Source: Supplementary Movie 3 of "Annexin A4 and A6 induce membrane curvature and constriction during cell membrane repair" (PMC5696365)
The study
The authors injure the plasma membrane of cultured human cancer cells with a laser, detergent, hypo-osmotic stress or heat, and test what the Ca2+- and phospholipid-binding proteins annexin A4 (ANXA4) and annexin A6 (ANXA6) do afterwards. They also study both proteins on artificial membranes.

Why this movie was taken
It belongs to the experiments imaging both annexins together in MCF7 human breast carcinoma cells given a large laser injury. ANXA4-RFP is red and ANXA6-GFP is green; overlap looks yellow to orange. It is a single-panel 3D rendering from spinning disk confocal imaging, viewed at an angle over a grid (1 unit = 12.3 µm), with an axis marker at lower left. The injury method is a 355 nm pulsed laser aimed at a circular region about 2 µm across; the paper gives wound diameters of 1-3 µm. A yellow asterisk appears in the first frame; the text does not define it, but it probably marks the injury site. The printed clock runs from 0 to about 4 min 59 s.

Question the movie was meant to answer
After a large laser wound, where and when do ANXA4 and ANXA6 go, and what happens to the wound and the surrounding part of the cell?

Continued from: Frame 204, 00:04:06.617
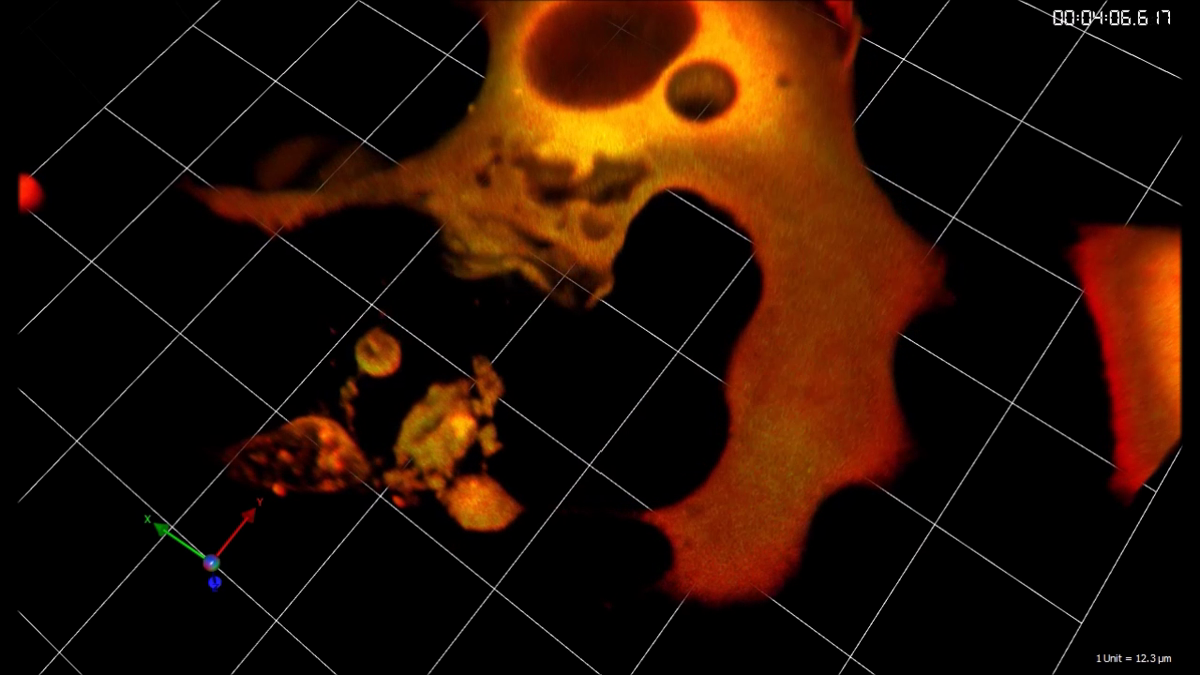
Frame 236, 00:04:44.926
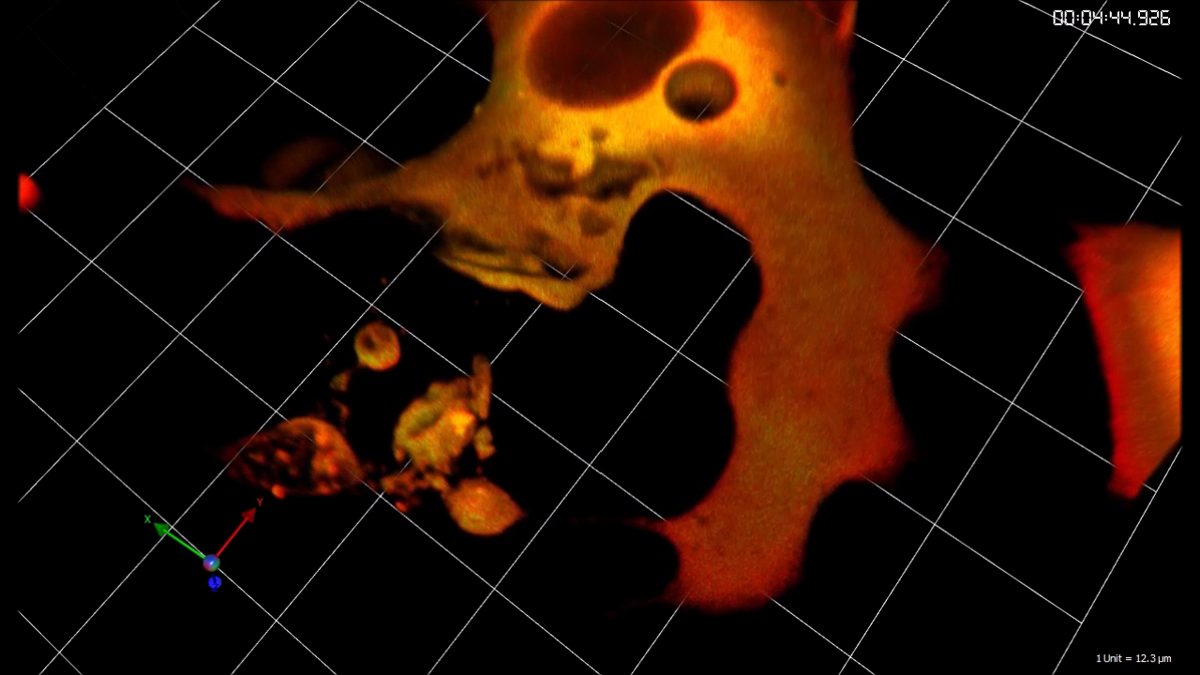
The surviving cell keeps rebuilding its free edge while the severed end decays passively, so repair here has meant sacrificing the wounded region rather than restoring it. In the flap facing the gap, the hooked tip blunts by about 4:14. From about 4:24 a second sheet extends along the edge, separated from the older fold by a dark cleft, and by 4:45 it forms a continuous, smooth rim. This layered advance again fits actin-driven ruffling. Some small annexin-poor spots fade while a larger oval one persists, and a new rounded spot appears between flap and nucleus at 4:45, so they are probably a mixture of transient folds and longer-lived pockets or vacuoles.

The arm's tip draws in slightly between two fine trailing filaments, which look like retraction fibres still anchored to the substrate. Both annexins remain diffuse there, with no flare, consistent with a sealed end and low Ca2+.

The collar keeps its slit and its annexins, so closure at the original hole remains unproven. The stump keeps dimming and the sphere shrinks slightly, as if these remnants slowly lose protein or volume. Nuclear ANXA4 has still not recovered.

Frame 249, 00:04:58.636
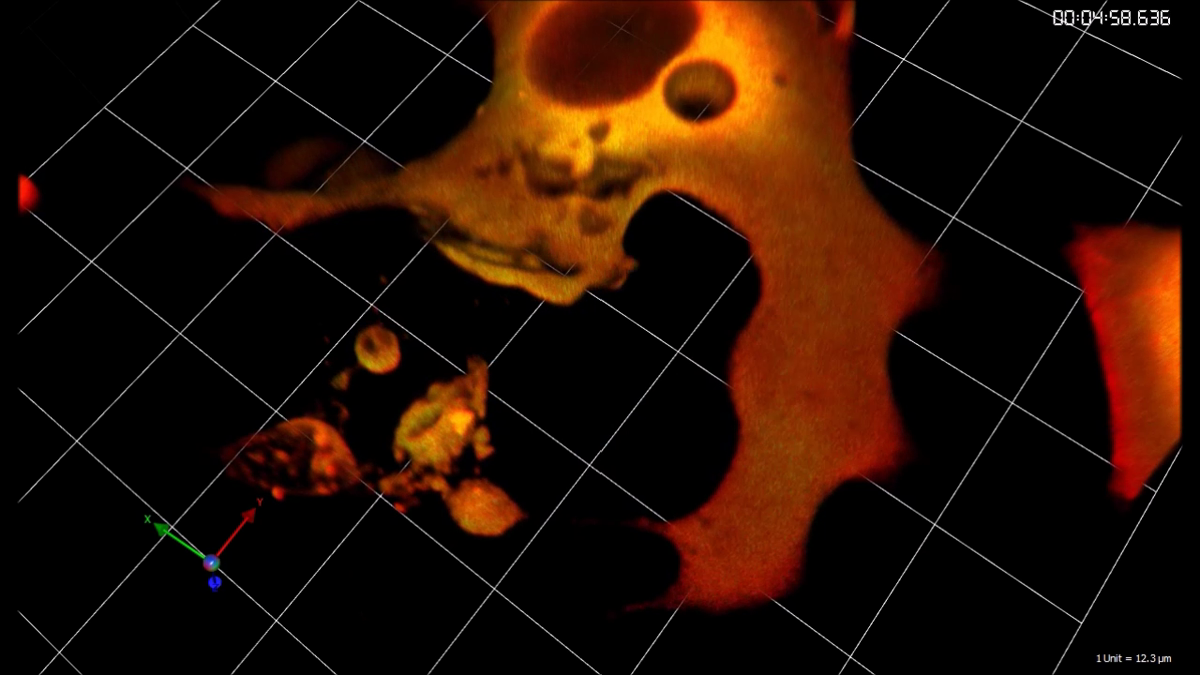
The surviving cell starts a new protrusion while its wounded end shows no new activity, so the movie ends with an active cell beside the remnants it has cut off. On the flap's side facing the main arm, a small bump appears by about 4:49 and curls into a dim loop by 4:55-4:59, carrying both annexins. It is probably an actin-driven ruffle folding back, and could be an early macropinocytic cup, though it is not seen to close into a vesicle. The neighbouring rim draws back slightly, so the edge is turning over rather than simply spreading. The new annexin-poor spot between flap and nucleus enlarges to about 1.5-2 µm, probably a growing vacuole or a pit in the upper surface.

The arm's tip stays smooth, with diffuse annexins and fine trailing filaments, consistent with a lasting seal. The collar keeps its slit and membrane-bound annexins, so this large wound shows early recruitment and folding, then loss of the damaged region, without demonstrated closure of the hole. Nuclear ANXA4 remains low. The oval body beside the nucleus, emptied of most of its ANXA6 during the first two minutes, is now a dark, rounded space in annexin-filled cytoplasm, so a vacuole is likely.

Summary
The plasma membrane keeps cytosolic Ca2+ low, so ANXA4 and ANXA6 start largely diffuse in this MCF7 cell. The laser opens the thin arm between about 3 and 24 seconds. Both annexins then move to membranes around the hole and speckle the wider arm, as expected if Ca2+ floods in. By about 51 seconds the collar thickens, the hole narrows from 4-5 µm to a slit of about 2.5 by 1 µm and the nearby lamella folds and withdraws. Between 55 and 72 seconds the surviving arm becomes smooth again, suggesting that Ca2+ falls and annexins release. The arm then pinches about 12 µm from the hole, leaving a thread by 1:37, probably through actomyosin tension and weakened adhesion. The thread stretches, is lost beside the stump at about 2:24-2:31 and has mostly faded by 2:51, so the wounded end appears severed, though an undetectably thin tether remains possible. The collar keeps its annexins, while the stump slowly dims and the links between remnants break up. The living cell ruffles from about 1:57 to 4:59. The cell saves its main body by apparently discarding the damaged part.

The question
The movie answers this partly. Both annexins gather around the wound by 24-27 seconds, with ANXA6 prominent in the collar and ANXA4 in nearby puncta. Both remain on the collar to the end. Their order of arrival cannot be read, because the earliest seconds after injury are missing. The hole narrows to a slit, stalls by about 1:08 and never visibly closes, whereas a wound in the paper's Movie 1 closes from view by about 43 seconds with wild-type ANXA4. Here the surrounding region instead folds, shrinks and appears to detach (1:37, 2:14, 2:51). The smooth arm at 4:06 and 4:59 suggests a sealed end, without proving it. Ca2+, dye entry and annexin-depleted cells are not shown, so annexins' role in folding or severing remains untested.

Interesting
First, the nucleus loses ANXA4 from about 30 seconds, is down to half by 1:15 and has not recovered at 4:59, although the arm's cytosol has. Movie 1 repeats this: nuclear wild-type ANXA4 falls to about 40% within 51 seconds, whereas the trimer mutant falls only to about 70%, in one cell each and with different wounds. ANXA4 may be held at the nuclear envelope or re-enter slowly. I am confident of the loss, but not its cause; Ca2+ imaging, an envelope marker and nuclear photobleaching would test it.

Second, the oval body beside the nucleus is strongly ANXA6-rich at the start and loses nearly 80% of that signal by about 2:00, in step with the nucleus. A neighbouring cell's ANXA6 fades by only about 15% over the whole movie, so ordinary bleaching is unlikely. It could be a vacuole or micronucleus that released ANXA6. Confidence in its identity is low. DNA and lysosomal dyes, with unwounded controls, would help.

Third, the neck pinches far from the hole without a bright annexin ring. In other work, excising large damaged areas requires F-actin build-up guided by ANXA2 [PMC6802926]. Contractile tension may choose the cutting site, with moderate confidence. Myosin inhibition, actin imaging and annexin knockdown would separate the mechanisms, and dye exclusion would test the seal.

